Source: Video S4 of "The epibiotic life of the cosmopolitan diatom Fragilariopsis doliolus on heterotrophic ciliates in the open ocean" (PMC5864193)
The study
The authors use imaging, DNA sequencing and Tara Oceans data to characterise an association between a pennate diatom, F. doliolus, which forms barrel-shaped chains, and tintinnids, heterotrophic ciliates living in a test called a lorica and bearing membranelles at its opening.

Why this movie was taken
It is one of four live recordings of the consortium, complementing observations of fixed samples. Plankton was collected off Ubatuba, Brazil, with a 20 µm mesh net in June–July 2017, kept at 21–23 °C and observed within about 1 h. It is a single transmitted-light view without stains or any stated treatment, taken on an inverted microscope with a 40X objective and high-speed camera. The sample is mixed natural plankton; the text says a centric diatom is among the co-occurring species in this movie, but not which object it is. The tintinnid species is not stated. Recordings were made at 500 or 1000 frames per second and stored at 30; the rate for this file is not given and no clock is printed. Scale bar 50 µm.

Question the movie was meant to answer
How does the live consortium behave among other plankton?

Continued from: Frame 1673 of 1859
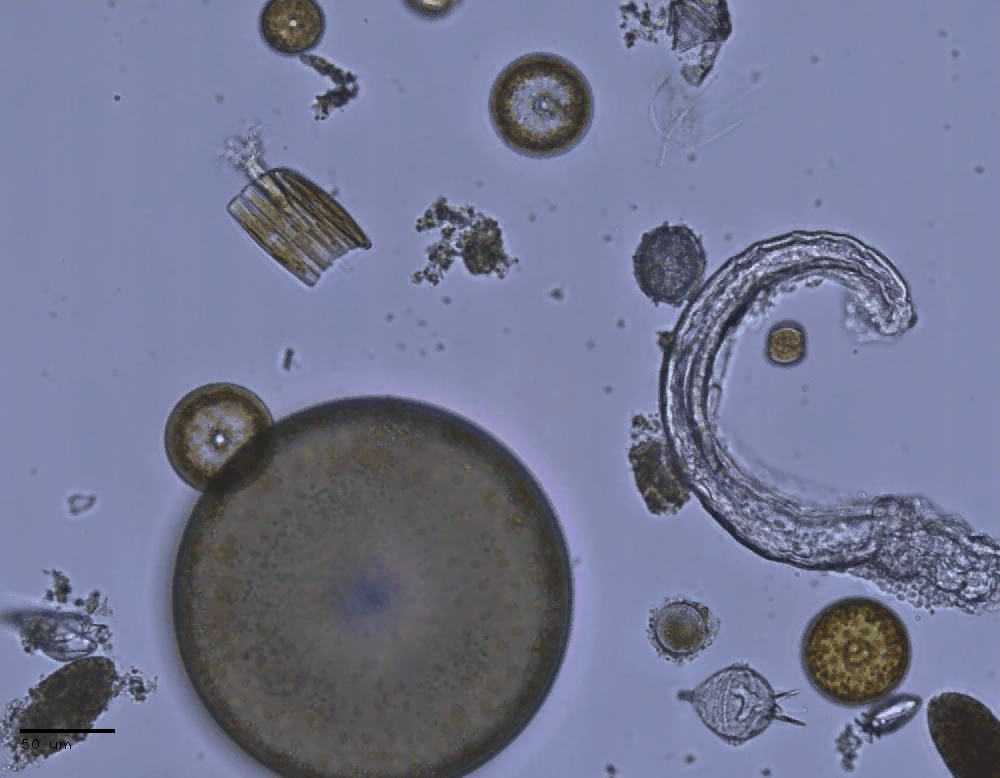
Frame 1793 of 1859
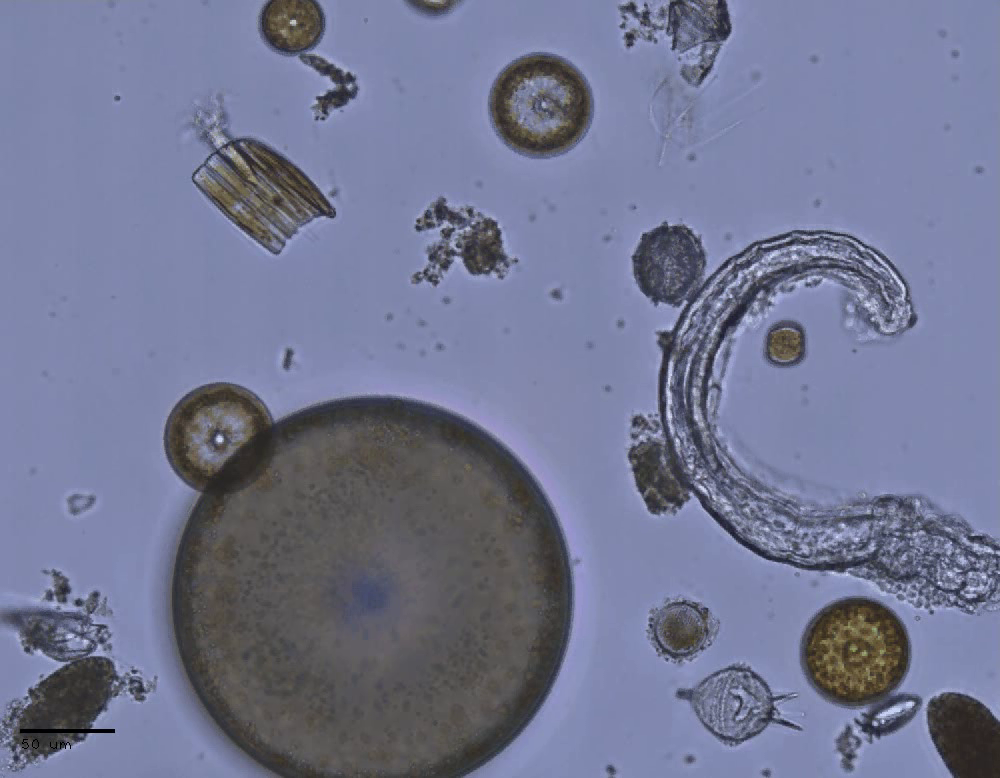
The ciliate holds its cruise, carrying the diatom barrel about 25 µm oral end first. Per frame this nearly equals the last interval, with no clear pause or burst. At this scale water drag would stop the pair almost at once if the membranelles quit, so steady progress means thrust is being renewed continuously and balances the drag. The barrel now turns by no more than about 1°, and the path follows its axis: the slight earlier swing has ended, and the membranelles probably deliver balanced thrust. Their outlines are soft because the oral end lies out of focus, so prey capture could not be seen here even if it occurred.

The gap from the giant disc grows from about 62 to 82 µm without any speed gain, supporting the view that its drag no longer matters. A particle beside the barrel wall stays put as the diatoms slide past, so bulk flow is not carrying them, though it may lie at another depth.

The chain stays attached and the ciliate extended. The dinoflagellate advances only 1–2 µm and tilts about 3°, with little change in its surface pattern, so its turning is dying away too.

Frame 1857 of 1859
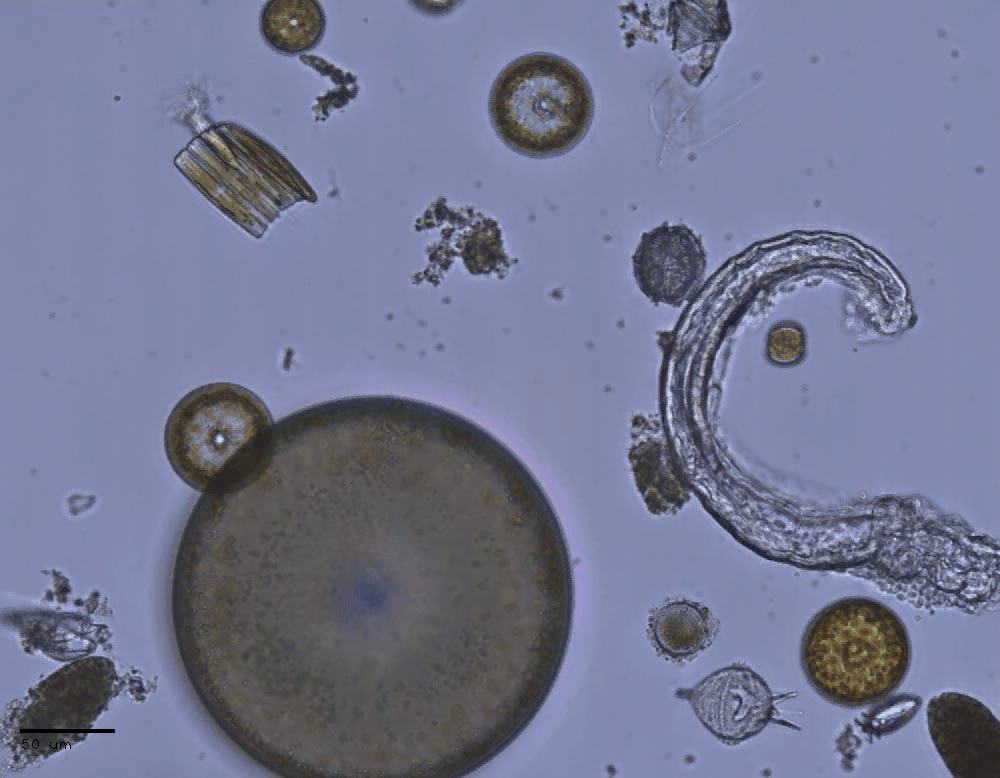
The ciliate is still cruising as the movie ends, carrying its diatoms about 12–13 µm oral end first, at nearly the same pace per frame as in the last two intervals. The barrel does not measurably rotate and its path follows its axis, so the splayed, changing membranelles are probably still delivering steady, balanced thrust. The gap from the giant disc reaches about 93 µm without a gain in speed, so the disc is probably no longer influencing the pair. The particle beside the barrel is left behind, again arguing against bulk flow.

The dinoflagellate shows no clear advance.

Across the movie, this ciliate has backed up, steered, accelerated and cruised without losing its diatoms, so the link withstands all those forces. The diatoms are clearly carried through the water. Whether that improves their nutrient supply, or their silica protects the ciliate, is untested here: neither feeding nor a predator attack was seen.

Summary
A tintinnid acts as the motor for a rigid load of *F. doliolus* frustules. Its membranelles probably supply the thrust. Distant neighbours stay put, so bulk flow does not carry the pair. With no printed clock, times are frame numbers; if every frame was kept, the movie spans about 2–4 s.

The ciliate advanced about 14 µm by frame 117, when the barrel's front corner came within about 1 µm of the giant disc in this view, then backed up almost to its start by 233. It turned by about 18° until 465 while creeping 5–6 µm, then towed forward from 465 to 929. It turned a further 27° while advancing from 929 to 1353, brushing past and displacing the tip of a debris aggregate. It accelerated and straightened from 1353 to about 1490, then cruised straight at about 0.2 µm per frame until 1857. Net travel was about 145 µm in the viewing plane, with the barrel axis turned by roughly 60°. The membranelles kept cycling every 17–21 frames throughout. The chain stayed attached and the ciliate extended. A *Protoperidinium*-like dinoflagellate swam independently, about 28 µm, mostly from 929 to 1673.

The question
The movie answers the question largely for movement, not for benefit. The live consortium behaves as one motile unit: the ciliate reverses (117–233), reorients (mainly 117–385), tows, turns (929–1353), accelerates (1353–1490) and cruises (1490–1857) without losing its diatoms. Near the giant, probably centric, disc it backs off and turns, an order of events like the avoiding reaction of *Paramecium* (PMC8208649), but whether it touched the disc is uncertain. At the aggregate it does not back off: it pushes the tip aside by 5–6 µm, slows and passes, and the tip then springs most of the way back. It does not approach the dinoflagellate. Neither encounter made it retract.

The movie shows no prey capture or predator attack, and there is one pair with no solitary tintinnid or free chain for comparison. It cannot show who benefits.

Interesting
1. *Nearly tenfold speed range at a nearly fixed beat.* The same load creeps at 233–465 and cruises after 1490, yet the membranelle cycle shortens only from about 20 to 18 frames. Travel per beat therefore rises, from about 0.5 to 3.6 µm. The speed and rhythm are well supported; the cause is uncertain: stroke direction, or release from the disc, aggregate or glass. Film at a known frame rate, in deep chambers with and without obstacles.

2. *Backing off near a solid object.* Small objects ahead of the mouth are drawn in during the tow and pushed away during the backing, which supports a reversed beat. In the authors' Video S3 a pair also backs away after its barrel meets a dinoflagellate's horn, later turning by about 90° and towing off. Moderate confidence in reversal, low in the trigger: the barrel, not the ciliate's own front, comes nearest. Test whether touching the diatoms alone makes the ciliate reverse.

3. *Straight cruising without clear roll.* Tintinnids often rotate as they swim, but the same frustules keep facing us at 1565–1857, even as the oral end tips out of focus. The wide barrel, or confinement by the slide, may suppress rotation. Moderate confidence, since the run is short. Compare bare and diatom-bearing tintinnids in three dimensions.

